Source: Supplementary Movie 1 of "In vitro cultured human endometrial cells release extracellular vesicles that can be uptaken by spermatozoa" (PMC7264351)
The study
The authors collect extracellular vesicles released by primary human endometrial cells in culture, and test whether spermatozoa from men with normal semen parameters interact with them and whether sperm function changes.

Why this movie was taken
It belongs to a co-culture experiment modelling the meeting of sperm and endometrial cells in the female tract. Endometrial cells were labelled for 2 h with Vybrant DiO (green, a lipophilic membrane dye), washed to remove free dye and kept 48 h in fresh medium. Unlabelled sperm were then added and the co-culture kept at 37 °C for a further 48 h. The view is a single green fluorescence channel from a time-lapse on a Zeiss Axio Imager M2 microscope. Green marks DiO, originally loaded only into the endometrial cells. Frame interval and scale are not given; no clock or scale bar is visible in the frames supplied.

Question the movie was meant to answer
Where is the green dye found in the co-culture, and do any labelled objects move or change over time?

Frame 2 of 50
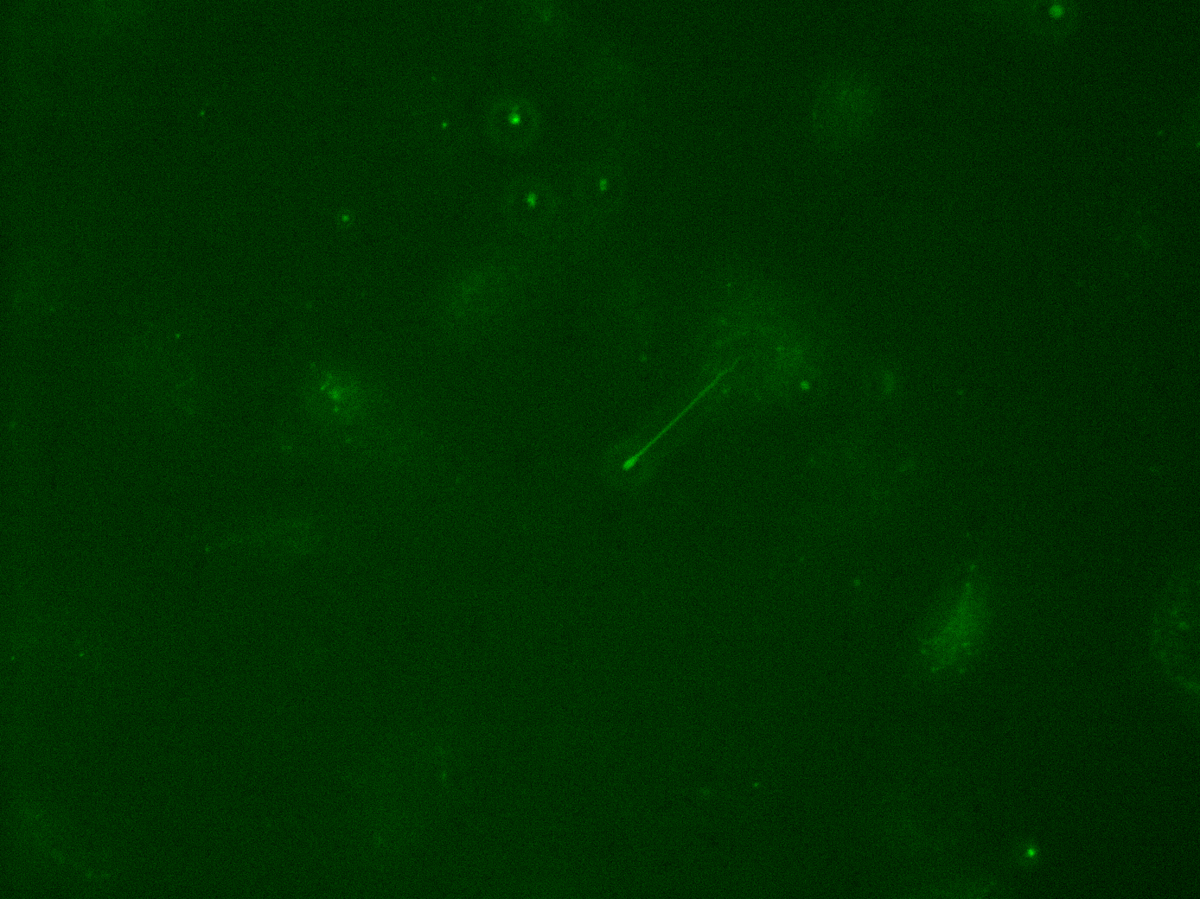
Endometrial cells line the uterus and release extracellular vesicles, small membrane-bound packets carrying lipid, protein and RNA, into fluid that sperm must cross. This co-culture asks whether endometrial membrane material reaches sperm. DiO sits in lipid bilayers, and cells that took it up usually internalise much of it into endosomes and lysosomes over a day or two; some can leave on shed vesicles. Sperm were added unlabelled, so dye on one would suggest transfer, by vesicles, direct membrane contact or residual free dye.

At this point the endometrial cells hold dim, grainy label: several broad, hazy bodies contain clustered puncta, as expected if the dye is now mostly in internal compartments. The striking exception is a small, bright, compact body with one long, thin, tapering process, roughly ten times as long as the body. Those proportions fit a human sperm's head and flagellum, with label along both, and its far end overlies or lies beside a dim endometrial cell. A retraction fibre from an endometrial cell is a less likely alternative. Its straight flagellum gives no sign of a beat, but one frame cannot show motility. Scattered bright spots could be dye-laden debris, vesicle clusters or sperm heads; single exosome-sized vesicles could not be identified by size here.

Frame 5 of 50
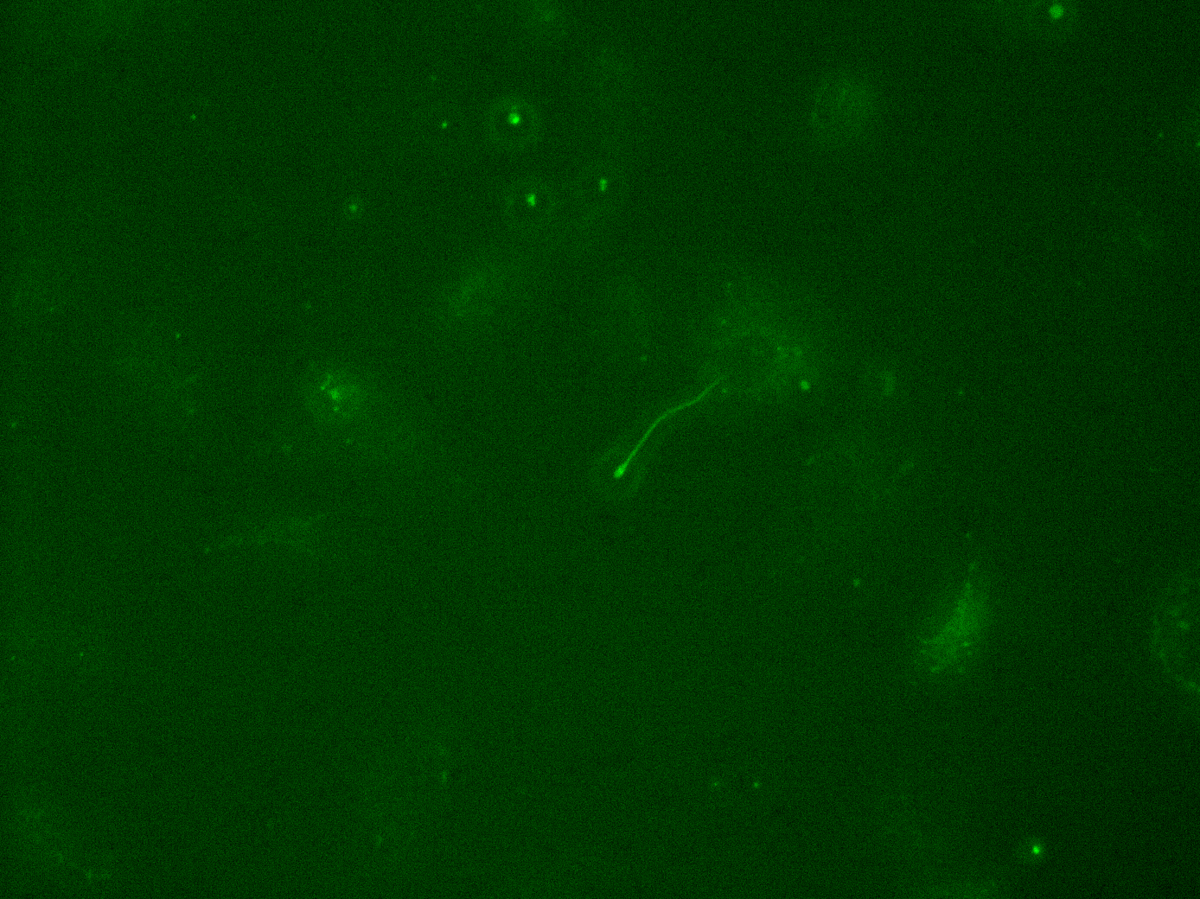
The labelled cell is a live spermatozoon: its flagellum is beating, which makes the retraction-fibre alternative very unlikely. The tail goes from straight to curved one way, then the other, then into a shallow S, while nearby endometrial cells hold their shape and place. Such alternating bends are known to come from axonemal dynein motors, fuelled by ATP, sliding microtubule doublets on opposite sides of the axoneme in turn. Label stays on the head and tail throughout, so the dye has not stopped this sperm's motility, but the route it took is still open.

The beat yields little travel: the head moves forward by about its own length, away from the endometrial cell near the tail tip. The sperm may be weakly propulsive or lightly stuck to the surface; the unknown frame interval prevents a beat frequency or speed. A few small labelled particles drift in differing directions, probably by Brownian motion or local fluid movement, while most stay put.

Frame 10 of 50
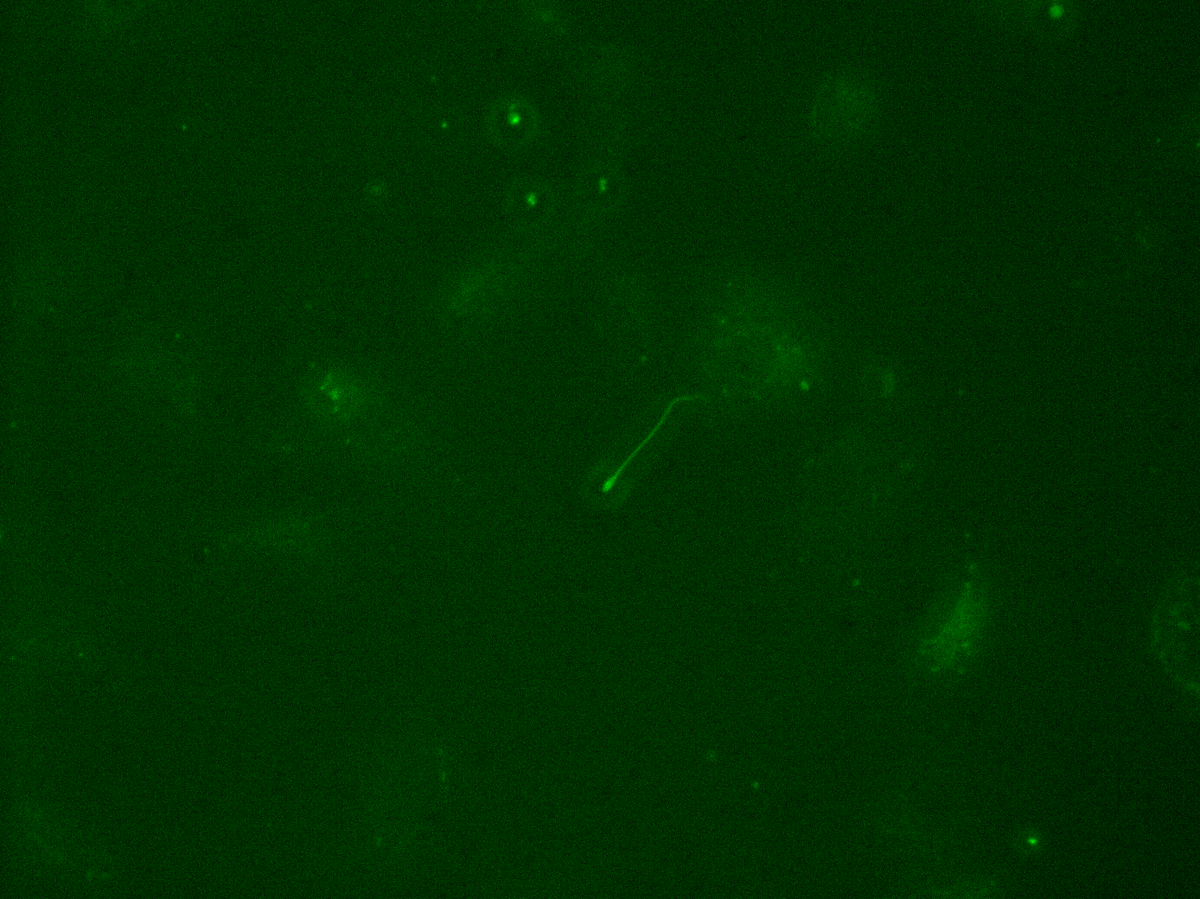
The spermatozoon keeps beating and creeps forward head first, again by about one head length, with its tail tip drawing away from the endometrial cell behind it. Free particles drift in different directions, so a shared current does not explain this advance. Bending is strongest in the distal half of the flagellum, which flips from side to side and ends in a sharp hook, while the part nearest the head stays straighter. In human sperm generally, outer dense fibres and the mitochondrial sheath stiffen the proximal tail, so bends grow toward the tip. The head also swings slightly as the tail reverses, which argues against firm sticking; weak thrust or loose surface drag is more likely. Sparse sampling may hide whole beats.

Endometrial cells hold their positions. Their label fades along with the background, probably photobleaching or changing illumination rather than dye release. The sperm shows no visible new dye uptake, so its labelling probably predates these frames.

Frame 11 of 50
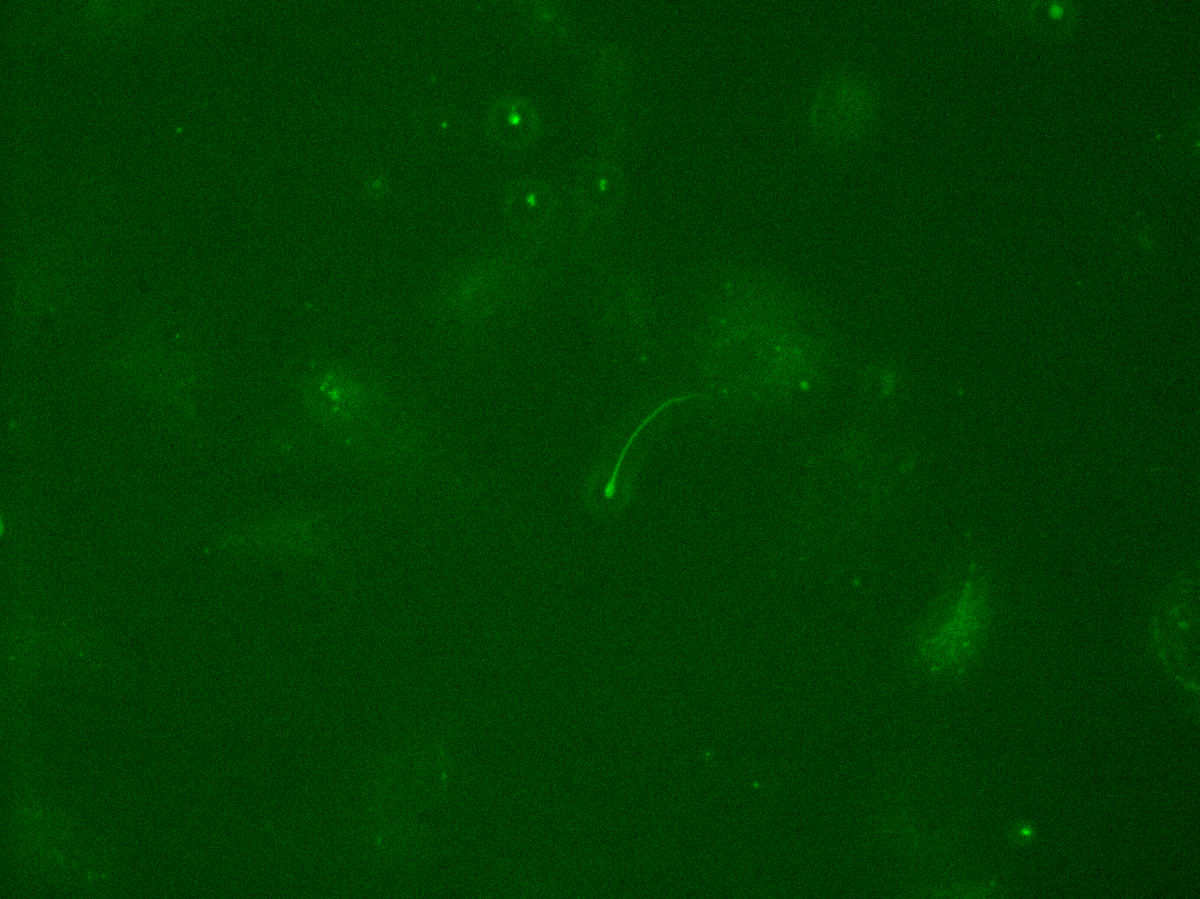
The spermatozoon goes on beating, but this interval turns its head more than it moves it forward. The sharp distal hook has given way to one smooth arc along nearly the whole flagellum, including the part near the head that was straighter before. The stiffer proximal tail therefore does bend, only more gently. In sperm generally, bends travel from head to tip, so this is probably a newer bend that formed after the hook passed on, with part of the beat unsampled. The head swings through a clear angle, as expected when it recoils against the tail's sideways push, and advances only a fraction of its length. Free yaw or a loose pivot on the surface would both fit.

Endometrial cells stay put, and their puncta show no directed movement toward the sperm. A few free particles shift while neighbouring bright ones remain still. The background brightens again, so the earlier dimming was more likely fluctuating illumination than photobleaching.

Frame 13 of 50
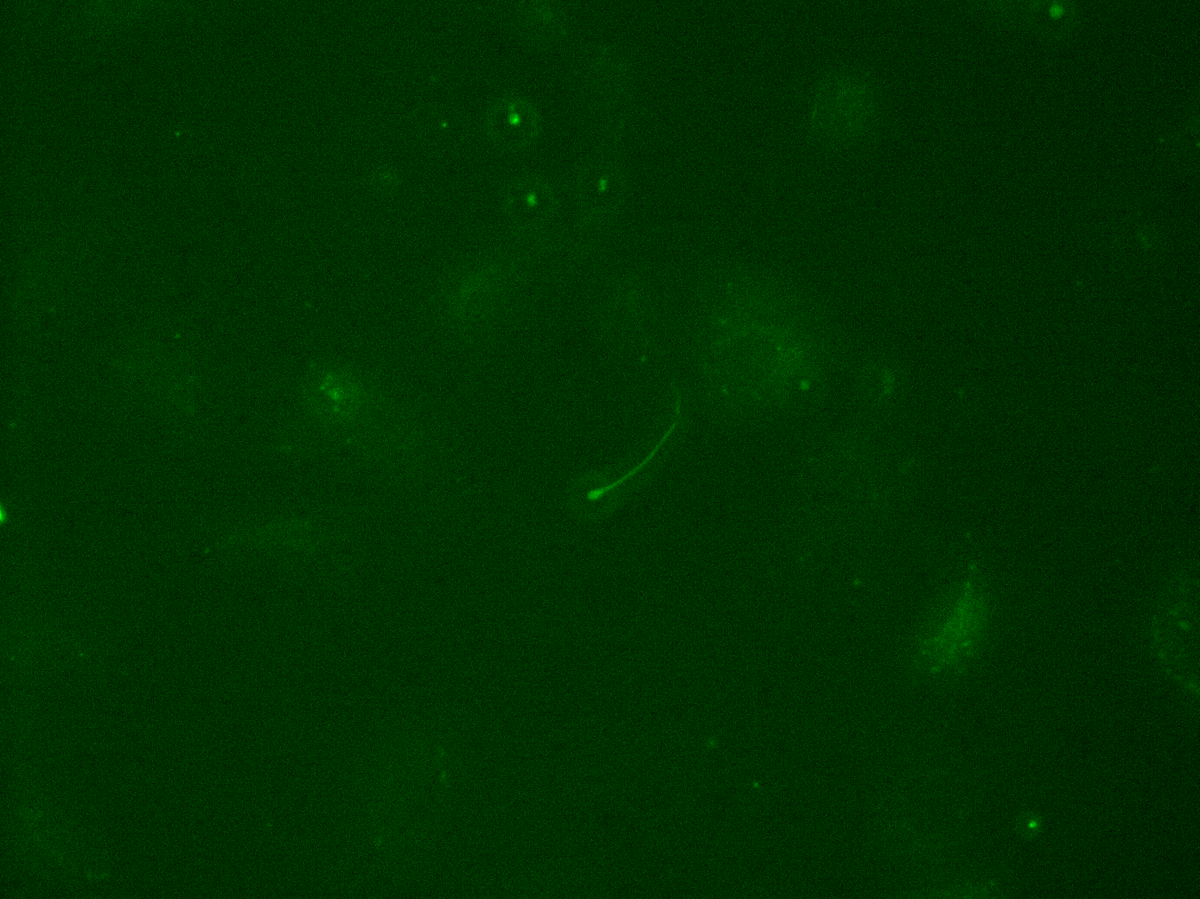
The spermatozoon reverses its flagellar bend: the single smooth arc gives way to an opposite curve, probably as dynein activity switches to the other side of the axoneme. The bend first appears sharply in the distal tail, beyond a nearly straight proximal part. It then lies closer to the tip while the proximal half takes on a gentle curve of the same sense. This fits the head-to-tip bend travel suggested earlier, though unsampled beats could mimic it. The last stretch of tail is also fainter, perhaps because it leaves the focal plane, as a three-dimensional beat would cause.

The head rotates through roughly 50° in the same direction across both steps. It shifts by about one head length early, then hardly at all, so the later stroke yields mainly yaw. That strengthens the case for a loose pivot at the head, but does not prove it.

Endometrial cells and their puncta remain in place, and nothing shows new label reaching the sperm.

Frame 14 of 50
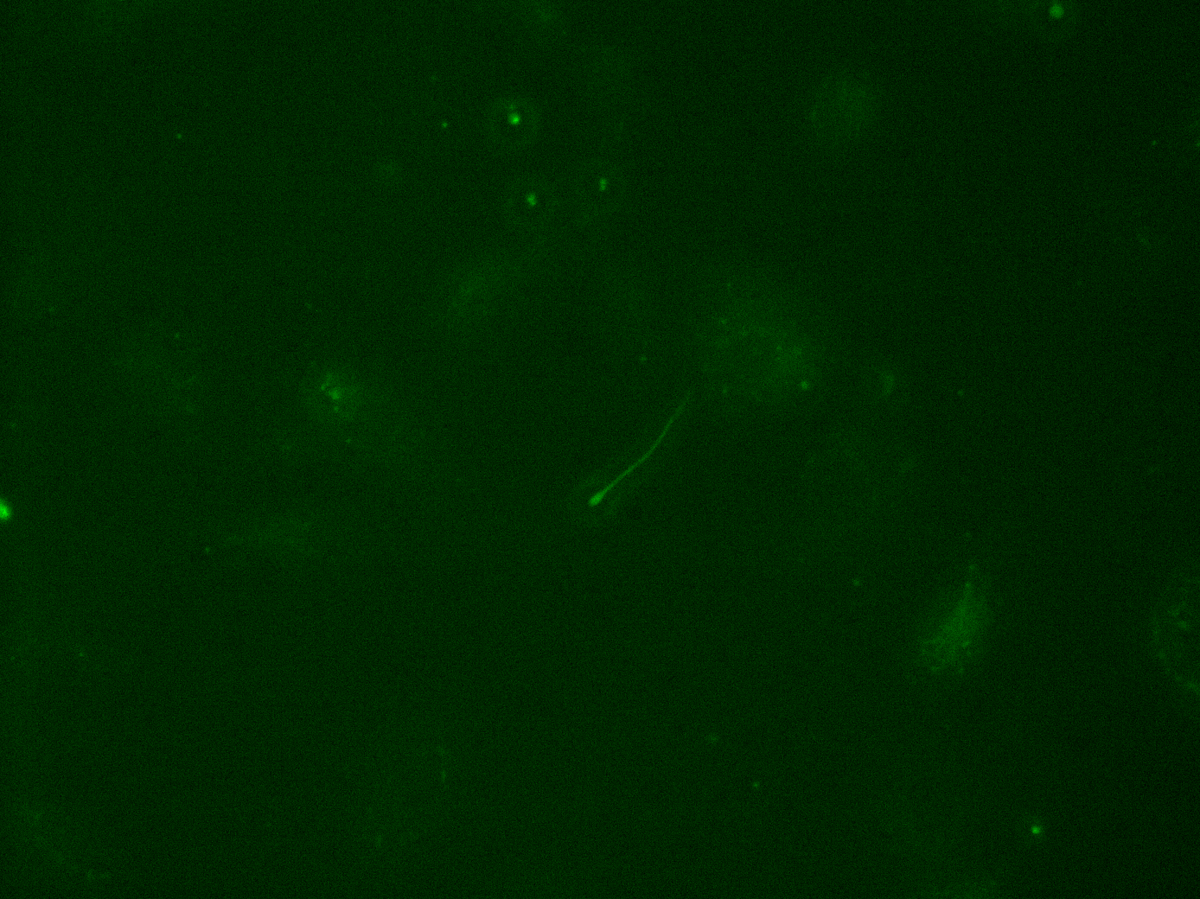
The spermatozoon relaxes the bend it had just made. The hook near its tail tip is gone, leaving a nearly straight flagellum with only a shallow bend of the same sense at mid-length. If bends travel toward the tip, the earlier one probably ran off the end and the flagellum was caught between strokes, though dynein switching itself cannot be seen and whole beats may be missed.

The head turns by roughly 20 to 25° as the tail unbends but shifts by less than its own length. The line from head to tail tip barely rotates, so this turn looks like local recoil from the changing tail curve rather than steering or the whole cell swinging about an anchor. A loose hold on the head remains possible, since there is still almost no travel.

A bright labelled body drifts slightly further into view at the far edge, with no tail to identify it, while the endometrial cells hold still. The overall dimming again fits fluctuating illumination, and no dye transfer is visible.

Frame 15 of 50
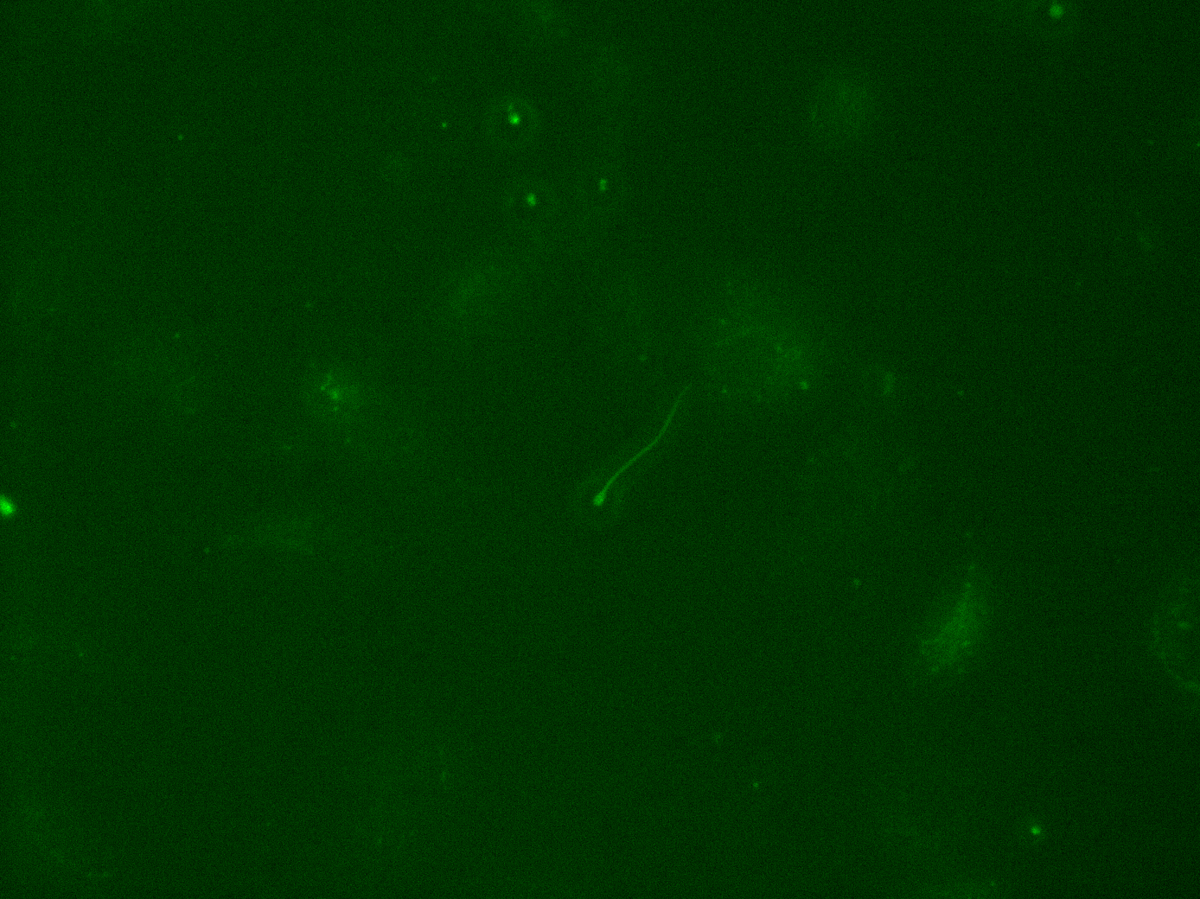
The spermatozoon starts a new bend at the base of its flagellum while the previous one moves on, so the nearly straight tail becomes a shallow S. The earlier mid-tail bend keeps its sense but is sharper and slightly farther from the head, and the part next to the head now curves the opposite way. This is what dynein activity alternating across the axoneme would produce as each bend travels toward the tip, and it is clearer support for head-to-tip travel than the earlier steps, though a missed beat could still mimic it.

The head turns by roughly 20° with the new basal curve but shifts only a fraction of its length, and the tail tip also barely moves. The two opposing bends probably push sideways in opposite directions, giving little net thrust; a loose hold on the head remains possible.

Endometrial cells and their puncta stay in place. The bright body at the edge drifts further in, compact and without a visible tail.

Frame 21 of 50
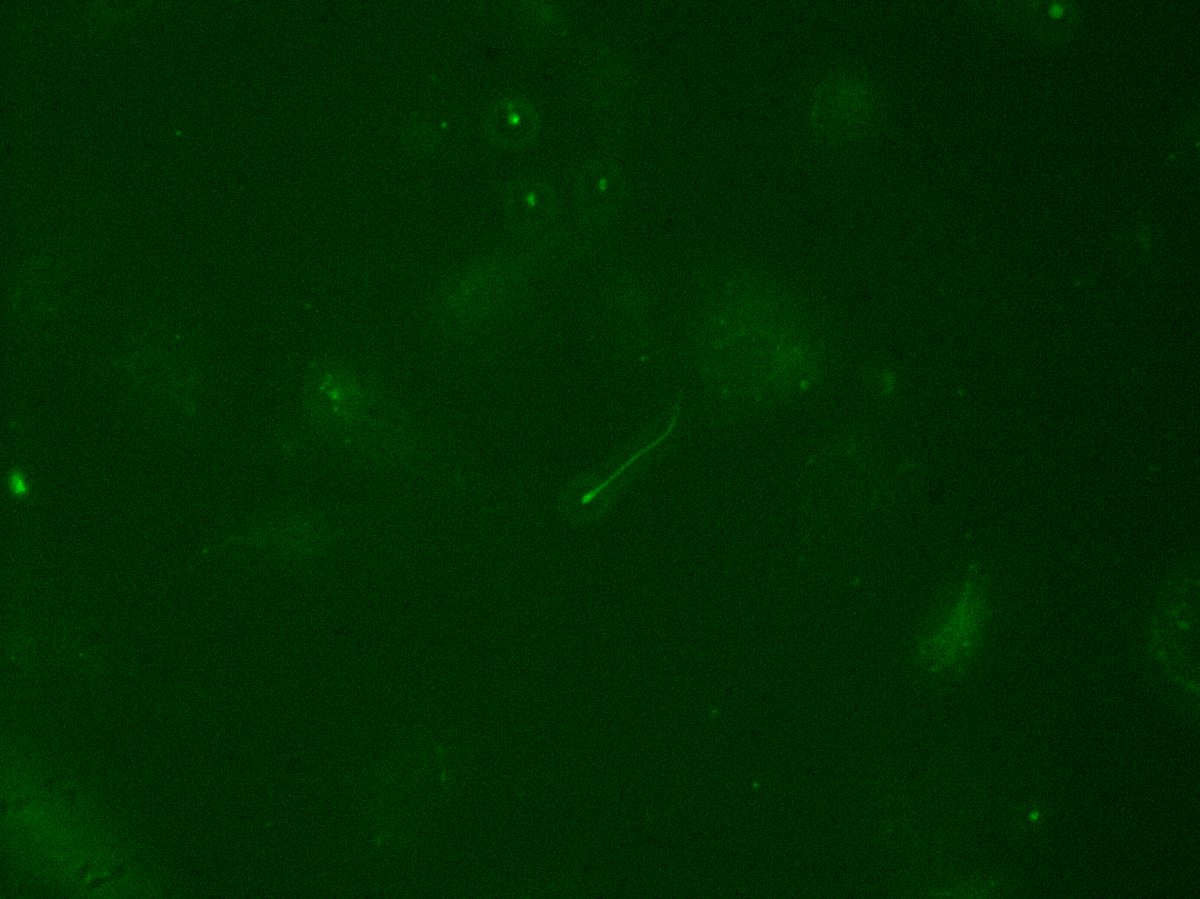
The spermatozoon keeps swinging its flagellum from side to side with little net progress. A smooth mid-tail bend unbends as the distal third flexes the opposite way, and this second bend stays at roughly the same distance from the head in the next view. A bend of that same sense then appears at the base, with the head swinging through roughly 25 to 30°, before the last view shows an almost straight proximal tail with a distal hook of the reverse sense. Bends forming at the base and later seen near the tip fit head-to-tip travel, but the hook's sense means at least one stroke formed and travelled unsampled. The head advances by about its own length as the tail straightens, slips partly back with the basal bend, and ends less than one head length ahead. Recoil or a loose hold would both explain that.

The bright body and at least two widely separated particles drift roughly the same way, suggesting weak local flow, although one distant particle differs. The sperm does not follow it, so either surface contact or its own weak thrust holds it against the flow. A broad, hazy labelled object emerges at one edge, probably an unfocused cell or debris. The other endometrial cells hold still, with no visible dye transfer.

